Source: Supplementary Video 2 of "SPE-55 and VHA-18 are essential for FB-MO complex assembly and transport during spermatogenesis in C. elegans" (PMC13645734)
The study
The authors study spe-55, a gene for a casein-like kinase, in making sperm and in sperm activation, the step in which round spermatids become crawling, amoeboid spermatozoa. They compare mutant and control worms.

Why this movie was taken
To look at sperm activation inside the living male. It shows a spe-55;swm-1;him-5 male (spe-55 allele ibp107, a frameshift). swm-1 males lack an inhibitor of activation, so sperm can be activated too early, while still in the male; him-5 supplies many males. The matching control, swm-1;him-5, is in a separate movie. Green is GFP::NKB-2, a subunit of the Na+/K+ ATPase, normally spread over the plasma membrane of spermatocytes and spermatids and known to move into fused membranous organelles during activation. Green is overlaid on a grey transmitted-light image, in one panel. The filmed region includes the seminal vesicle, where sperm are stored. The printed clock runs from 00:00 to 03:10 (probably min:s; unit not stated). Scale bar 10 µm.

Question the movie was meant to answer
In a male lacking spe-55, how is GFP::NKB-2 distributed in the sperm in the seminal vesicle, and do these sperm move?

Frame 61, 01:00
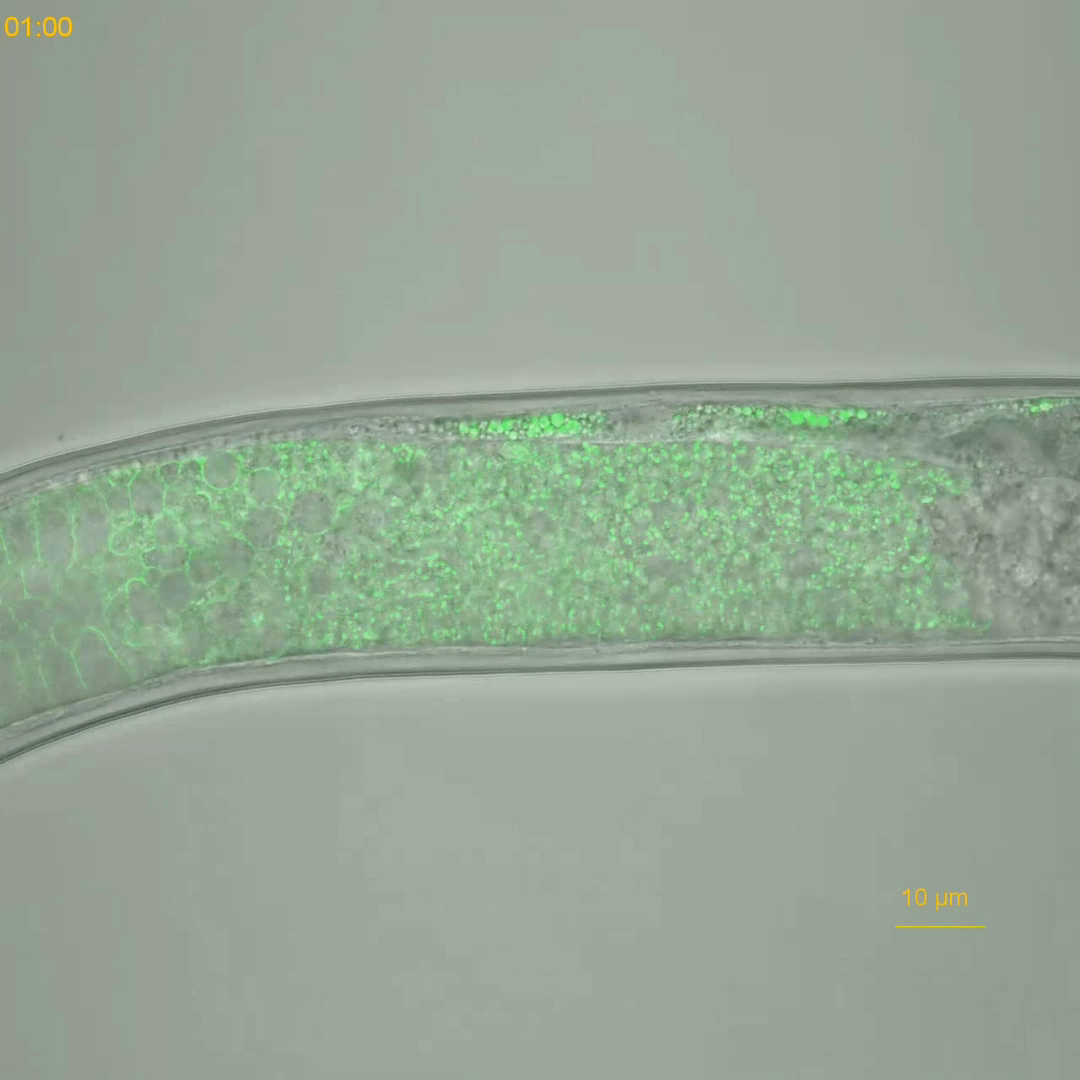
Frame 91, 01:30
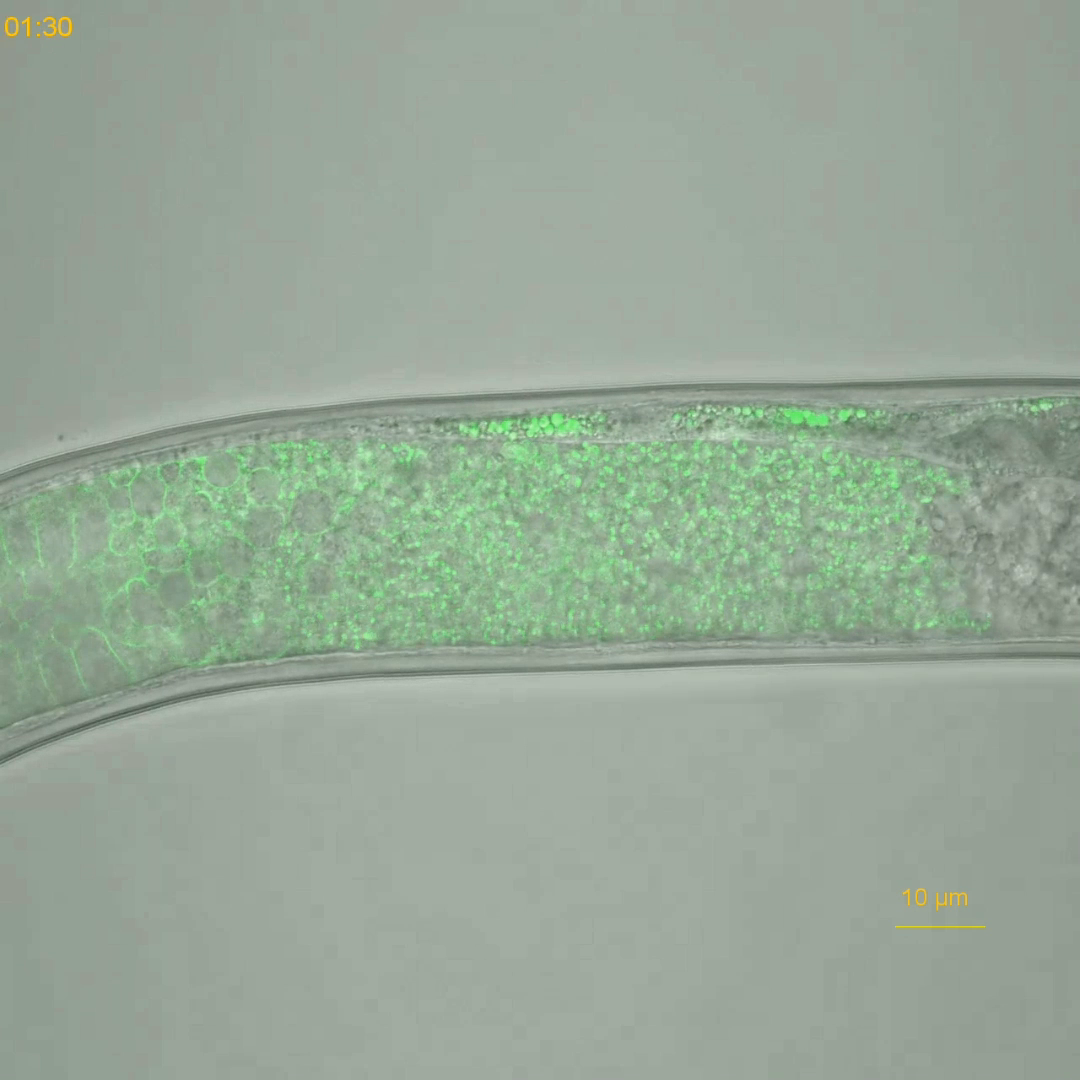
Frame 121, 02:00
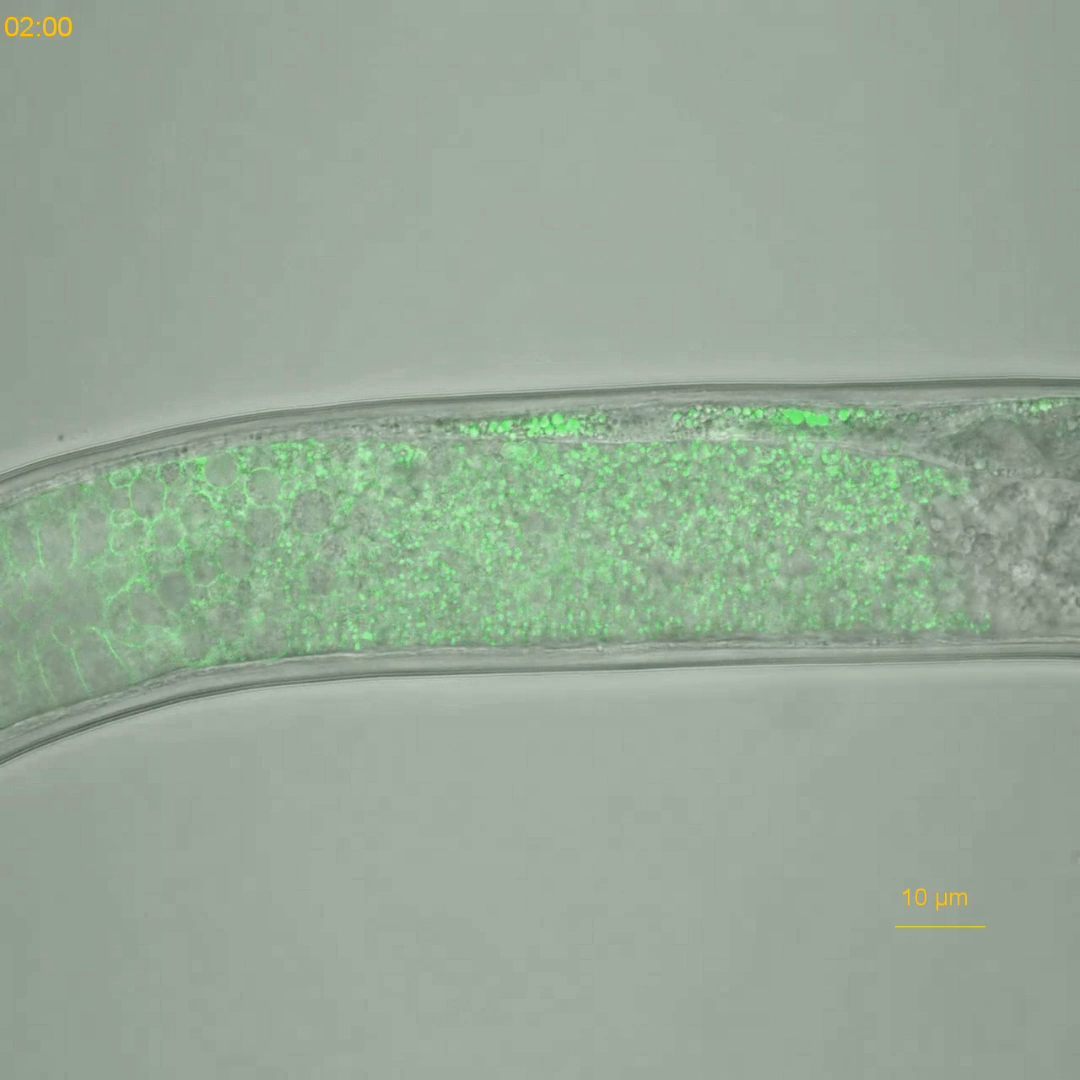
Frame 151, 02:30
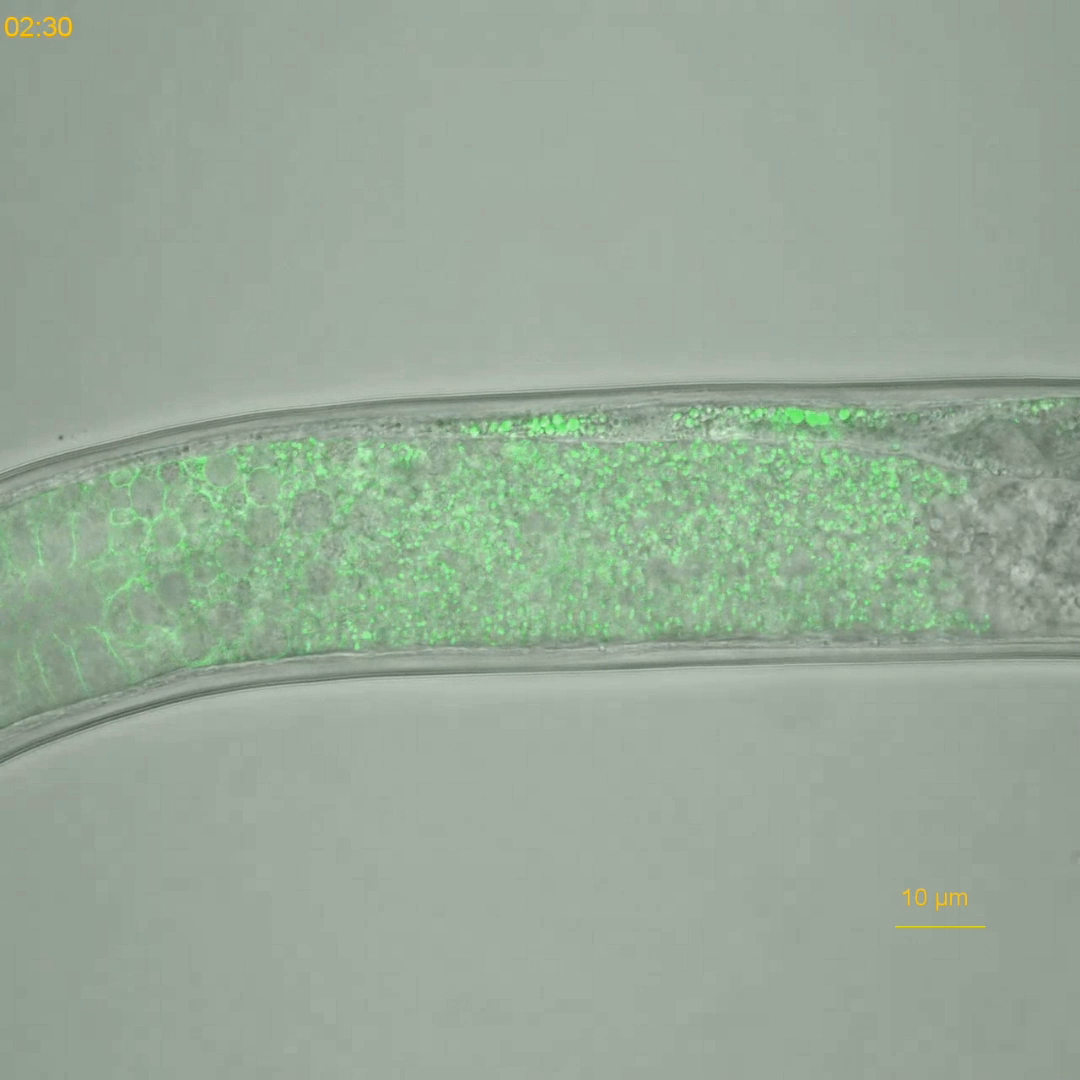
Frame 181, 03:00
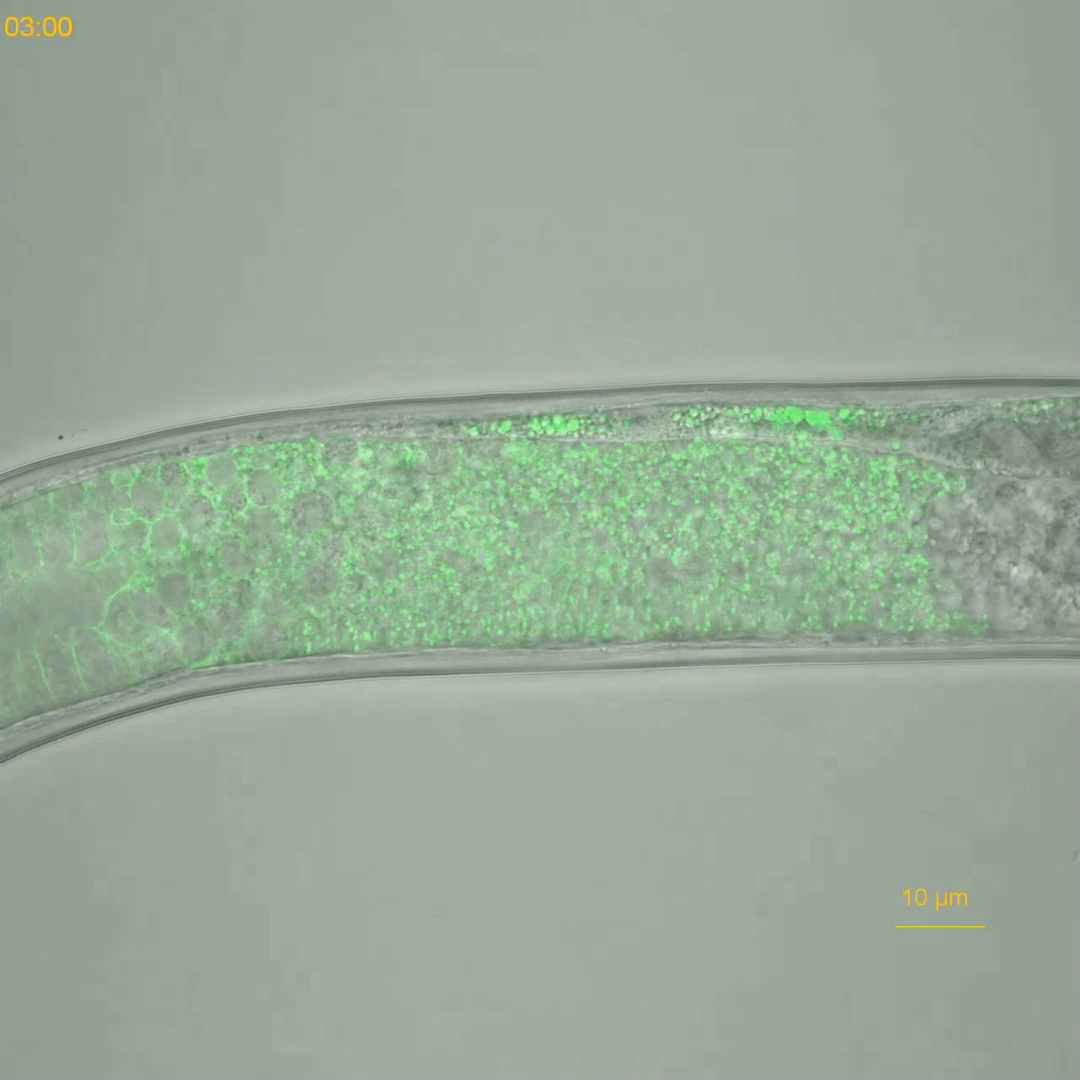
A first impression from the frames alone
NKB-2 switches from outlines to spots close to where spermatids should form. Frames: large round cells with continuous NKB-2 outlines lie directly beside spot-filled material, with no resolved broad zone of small, evenly ringed spermatids between them. Background: spermatids normally keep NKB-2 spread over the plasma membrane. Inference: either activation follows budding almost at once when SWM-1 is absent, or SPE-55 is needed to place NKB-2 correctly during budding, so the spots would have nothing to do with activation. The second option would change the reading of the whole movie. Crowding could hide a thin zone of ringed spermatids.

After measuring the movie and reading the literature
Sperm marker turns spotty beside the forming sperm
In the one mutant male filmed, a membrane protein outlines the sperm-forming cells but appears as spots in the sperm directly beside them; a supplementary figure shows the same mutation with normal outlines when the activation brake SWM-1 is present, so loss of that brake explains the spots better than faulty sorting during budding.

What could not be tested comes first. No cell was followed from budding to spots, nothing marks DNA or organelles, and each genotype is one male in one plane. The border is seen; its cause and timing are inferred.

In the C. elegans male, germ cells mature along a tube and bud off spermatids that wait, unactivated, in the seminal vesicle. NKB-2 normally outlines spermatocytes and waiting spermatids, and gathers into spots where membranous organelles fuse at activation. The first reader saw outlined cells directly beside spotted sperm in a spe-55;swm-1 male and asked whether the spots mean early activation or a budding fault.

The observation holds for this male. Outlines reach about x = 290 and spots begin at 280-300. At the border (x 260-320), small even rings number 2/40, 0/42, 0/42, 0/44 and 0/42 in five images of the same cells. The test works on real material, though less well than synthetic images suggested: the movie's own rings shrunk to sperm size pass 38-42%, and bands of them pasted at the border give 5/16, 11/29 and 15/47, against none unpasted. A few rings pass elsewhere, at about the store's rate of 4-8%. The spot-versus-line index steps up in five of five images but falls back beyond the border. Nothing changes measurably over time.

Two comparisons separate the readings. In Figure S2B, the spe-55;him-5 male shown, which keeps SWM-1, has outlined spermatids up to the spermatocyte border, like him-5. That meets the first reader's own condition for refuting mis-sorting, though it is one image read by eye. In the swm-1;him-5 control movie, with SPE-55 intact, small even rings are also rare (2-6%), although there the test is weaker (18-25% on shrunken rings) and the border more ragged. Figure S7B shows what mis-placed NKB-2 looks like in another mutant, vha-18. General SPE-55-dependent misplacement is left at about 4%.

The best account is early activation without SWM-1, about 80%. PMC3219595 shows that TRY-5 is needed for activation in swm-1 males and spreads into the vesicle lumen there. What is left as new is where along the gonad the marker becomes spotty. That activation starts at budding, without SPE-55, is possible (about 20%) but untested. Main Figure 2 could not be displayed. The finding is a modest detail of a known phenotype, and the supplement answers its more exciting reading.

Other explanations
1. SPE-55 places NKB-2 during budding, regardless of activation: about 4%. Against: S2B, 1 spe-55;him-5 image with outlines, the refutation the first reader specified; spotted sperm in the control movie with SPE-55 present. For: no measurement.
2. Mis-sorting only when SPE-55 and SWM-1 are both missing: about 5%. Not excluded by S2B. The control makes it unnecessary, but the control test is weaker and its border looks different.
3. A ringed zone hidden by crowding or focal plane: about 10%. Against: pasted real rings are recovered (5/16 to 15/47 versus 0), and outlines of packed spermatids are readable in S2B. For: one plane only; shrinking flatters the rings.
4. Compression or display artefact: about 1% for frames 61-191, since outlines and spots are both resolved in the same images.

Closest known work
Nearest: PMC3219595 (opened in part). swm-1 males hold activated sperm in the seminal vesicle, this needs TRY-5, and TRY-5::GFP spreads into the vesicle lumen without SWM-1. Left as new: where along the gonad NKB-2 turns spotty, in spe-55;swm-1, which is a small spatial detail.
PMC13645734 (source, opened): spots in both swm-1 strains, outlines when SWM-1 is kept; border not described.
PMC3219610 (opened in part): commentary, same swm-1 phenotype.
PMC10136096 (opened in part): review; Na+/K+-ATPase (CATP-4/NKB-2) moves from spermatid membrane to fusion pores, citing Wang et al. 2021, not opened.
PMC3590197 (opened in part): spe-46 spermatids with prematurely fused MOs and no other sign of activation; MOs segregate normally at budding. Another gene, FM1-43.
PMC6485759 (opened in part): budding and residual bodies; no swm-1 result in the passages read.
PMC2383881 (not opened, search result): spe-4 inhibits spermatid activation.

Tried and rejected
- Reading 40-50 px rings as spermatids because the printed bar makes them about 5 um: rejected; they are about twice the width of isolated sperm, in line with S2B.
- Synthetic rings as the only positive control: replaced by shrunken and pasted real rings, which pass far less often (38-42% and 31-38%, not 86-95%).
- Spot-versus-line index as main evidence: support only; small step, falls back, noisy in the control.
- Watching for a cell switching: nothing measurable.
- Body width at x=900 in the main movie: edge finder caught the scale bar; discarded.
- Video 4: wrong tissue.

